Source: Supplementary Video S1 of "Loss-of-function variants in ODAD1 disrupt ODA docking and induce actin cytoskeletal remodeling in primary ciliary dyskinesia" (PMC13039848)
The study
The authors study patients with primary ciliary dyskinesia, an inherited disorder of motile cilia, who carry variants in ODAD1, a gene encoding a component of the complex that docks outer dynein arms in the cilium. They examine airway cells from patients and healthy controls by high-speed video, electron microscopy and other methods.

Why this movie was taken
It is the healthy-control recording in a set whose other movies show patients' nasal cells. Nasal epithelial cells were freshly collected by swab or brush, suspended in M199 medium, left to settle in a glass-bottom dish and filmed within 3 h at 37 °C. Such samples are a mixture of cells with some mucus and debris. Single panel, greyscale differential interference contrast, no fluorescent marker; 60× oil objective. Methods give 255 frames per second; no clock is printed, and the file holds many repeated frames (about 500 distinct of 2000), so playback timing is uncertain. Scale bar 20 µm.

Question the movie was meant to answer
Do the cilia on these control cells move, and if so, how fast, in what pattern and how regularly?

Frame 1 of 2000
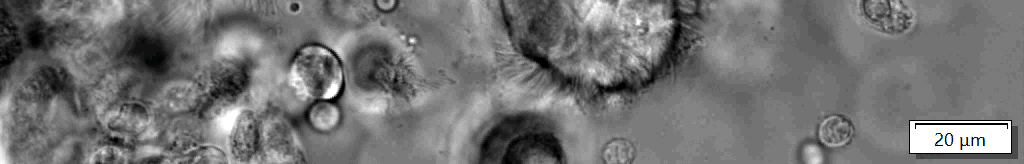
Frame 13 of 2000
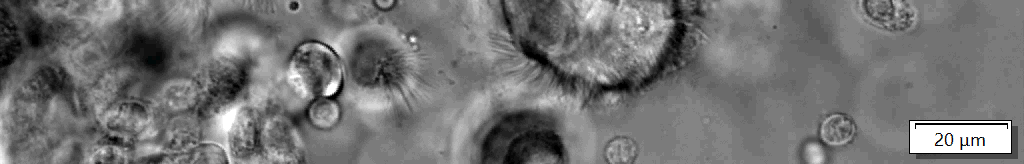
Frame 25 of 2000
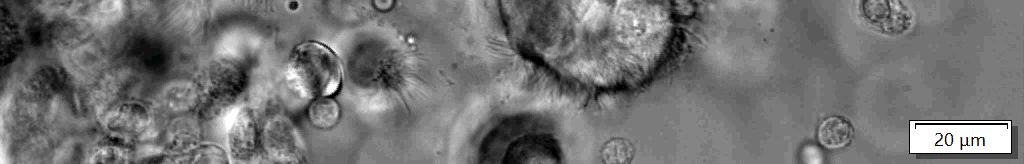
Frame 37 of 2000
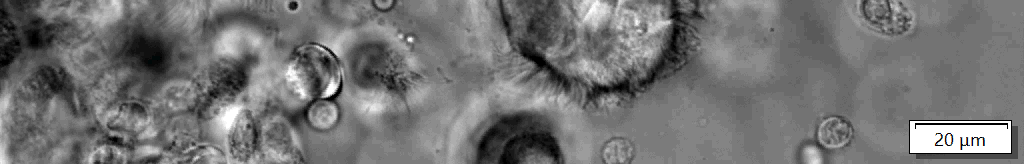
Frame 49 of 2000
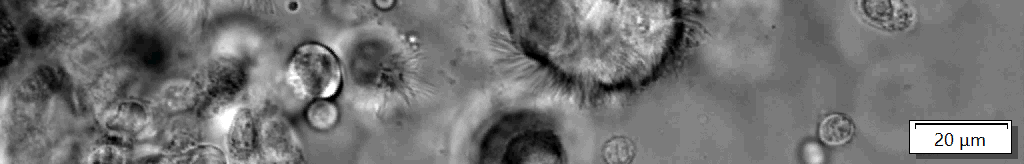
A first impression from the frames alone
Loose cells rock about a micrometre for some 48 tuft beats but go nowhere, as if held in an elastic medium. The loose cells stay at nearly the same positions from the first frame to the last, while the notes record rocking of up to about 1.3 µm, together with one another and partly with the larger cluster. Free cells beside an asymmetrically beating fringe would be expected to drift at least slowly, and ciliary flow near glass should weaken quickly with distance. An unseen mucus gel or strand linking the cells to the cluster would explain both the shared rocking and the faithful return. The notes prefer oscillating flow; elastic tethering is my inference. Cells stuck to the glass by a flexible contact remain possible.

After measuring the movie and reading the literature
Loose nasal cells rock with cilia, held loosely
In one control movie, two loose cells about 40 micrometres from a beating ciliated clump rock together by about a micrometre and neither wander nor turn as free cells should, while one speck between them wanders as if in water, so they are held, but not by one continuous jelly.

Said first: the tests that would name the cause (mucin label, beads at known heights, mucolytic wash) cannot be run on this movie. That cells are held is shown; what holds them is inferred.

The movie is the paper's healthy nasal control. The finding was that loose cells rock with the cilia but go nowhere, perhaps in an unseen elastic medium.

The rocking is real in three of three sharp right-hand cells, including two at 37 and 41 µm from the large cluster, which move about 1 µm peak to peak. In the ciliary band the two far cells follow each other and partly the cluster (r 0.66-0.78), but not the left half (about 0-0.3), which excludes camera shake as the cause. From 17 to 41 µm the size does not fall.

Staying put is weak evidence alone, so I tested diffusion and turning. Averaged over beats, the two far cells stay within 0.02-0.04 µm² at every lag and turn under 0.3° rms at lag 84. Below the beat frequency they shift together, and their separation holds to 25-40 nm. Two others are less faithful: one bright cell creeps 2.3 px and the nearest cell turns 2.2°.

With the same tracker, 9 of 12 well-tracked patient cells turn more than 1° at lag 84, up to 21°; three do not, and the S2 cell turns only 0.36°. Timing differs between movies, so this is supportive only.

Five of six specks keep their place, but three may belong to an out-of-focus body and two track noisily. The sixth wanders about 2 µm as if in water, while oscillating in step at 0.57-0.81 of the cells' amplitude, with intervals below 1. So the liquid oscillates, and one continuous gel is excluded where this speck lies. Cells anchored to glass should move less than the liquid; these move more. I therefore favour a sparse watery network shaken by the cluster (about 60%) over loose glass attachment in oscillating flow (about 30%). This rests on one speck of unknown height. Slow motion is also partly shared by the left half, so a small whole-sample shift may add to it.

The motion did not repeat in 0 of 5 patient movies, which are not matched controls.

The paper notes unavoidable mucus and debris but does not report or plot this. In the nearest opened paper, PMC5510810, ciliary oscillation in Newtonian fluid matters only very near the edge. What is left as new is held cells rocking at about 40 µm: a modest new case of known mucus mechanics.

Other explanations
1. Cells weakly stuck to glass and rocked by oscillating flow (about 30%). For: the free speck shows the liquid itself oscillates in phase; glass contact also stops diffusion and turning; a shared slow flow could give correlated slow motion; several patient cells are also restrained. Against: the cells move more than the free speck between them (gain intervals below 1), whereas anchored cells should lag the fluid; specks and a blurred body share their amplitude. The speck's height is unknown and it is one case, so this is not decisive.
2. Oscillating flow alone, cells free (about 6%). Against: 2 far cells locked in position and angle; separations held to 25-40 nm. For: the free speck shows little steady stream, so the first reader's premise that free cells must drift is weak here.
3. One uniform elastic gel (about 3%). Against: the wandering speck.
4. Stage or camera shake (under 1% for the beat-frequency rocking). Against: left-half objects correlate with the right at about 0-0.3 in that band. It may contribute to slow motion.
5. Compression: explains the blurred ring's 0.1 px motion, not sharp cells tracked at correlation 0.97-0.99.

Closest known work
Nearest opened: PMC5510810 (passages), a model of micro-beads in Newtonian flow above human nasal ciliated edges; steady flow dominates and the oscillating part matters only very close to the edge. Same: nasal ciliated edge, objects beyond the cilia. Left as new: rocking of held cells at about 40 µm with little net motion.
PMC5510807 (passages): companion experiment, nasal brushings in water with 4.5 µm beads that travel.
PMC9060506 (passages): elastic mucus strands make particles recoil in CF pig airways; same restraint, but centimetres over minutes rather than beat by beat.
PMC13672628 (passages): reflection microscopy of mucociliary activity; no rocking bystanders in the passages read.
PMC5451080 (abstract only): worm mucus is water-like to small probes, more viscous to larger ones; size alone does not explain the small locked specks here.
PMC10690152 (abstract only): extreme heterogeneity of airway mucus.

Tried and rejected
Stage shake as cause of the rocking (left half disagrees). Following the nearest extremum lost faint specks; replaced by restrained tracking, whose search window can itself favour staying put, so the two faint specks are weak evidence. At empty positions that tracker still gives r 0.09-0.35 with the cells. A first track of the free speck failed after about index 230 as it faded; only 230 frames are used. Box (900,95) is compression-limited and unused. Some S2 and S8 boxes (q 0.45-0.59) and one S7 rotation track (q 0.24) were ignored. Monotonic decay of amplitude with distance was sought and not found.

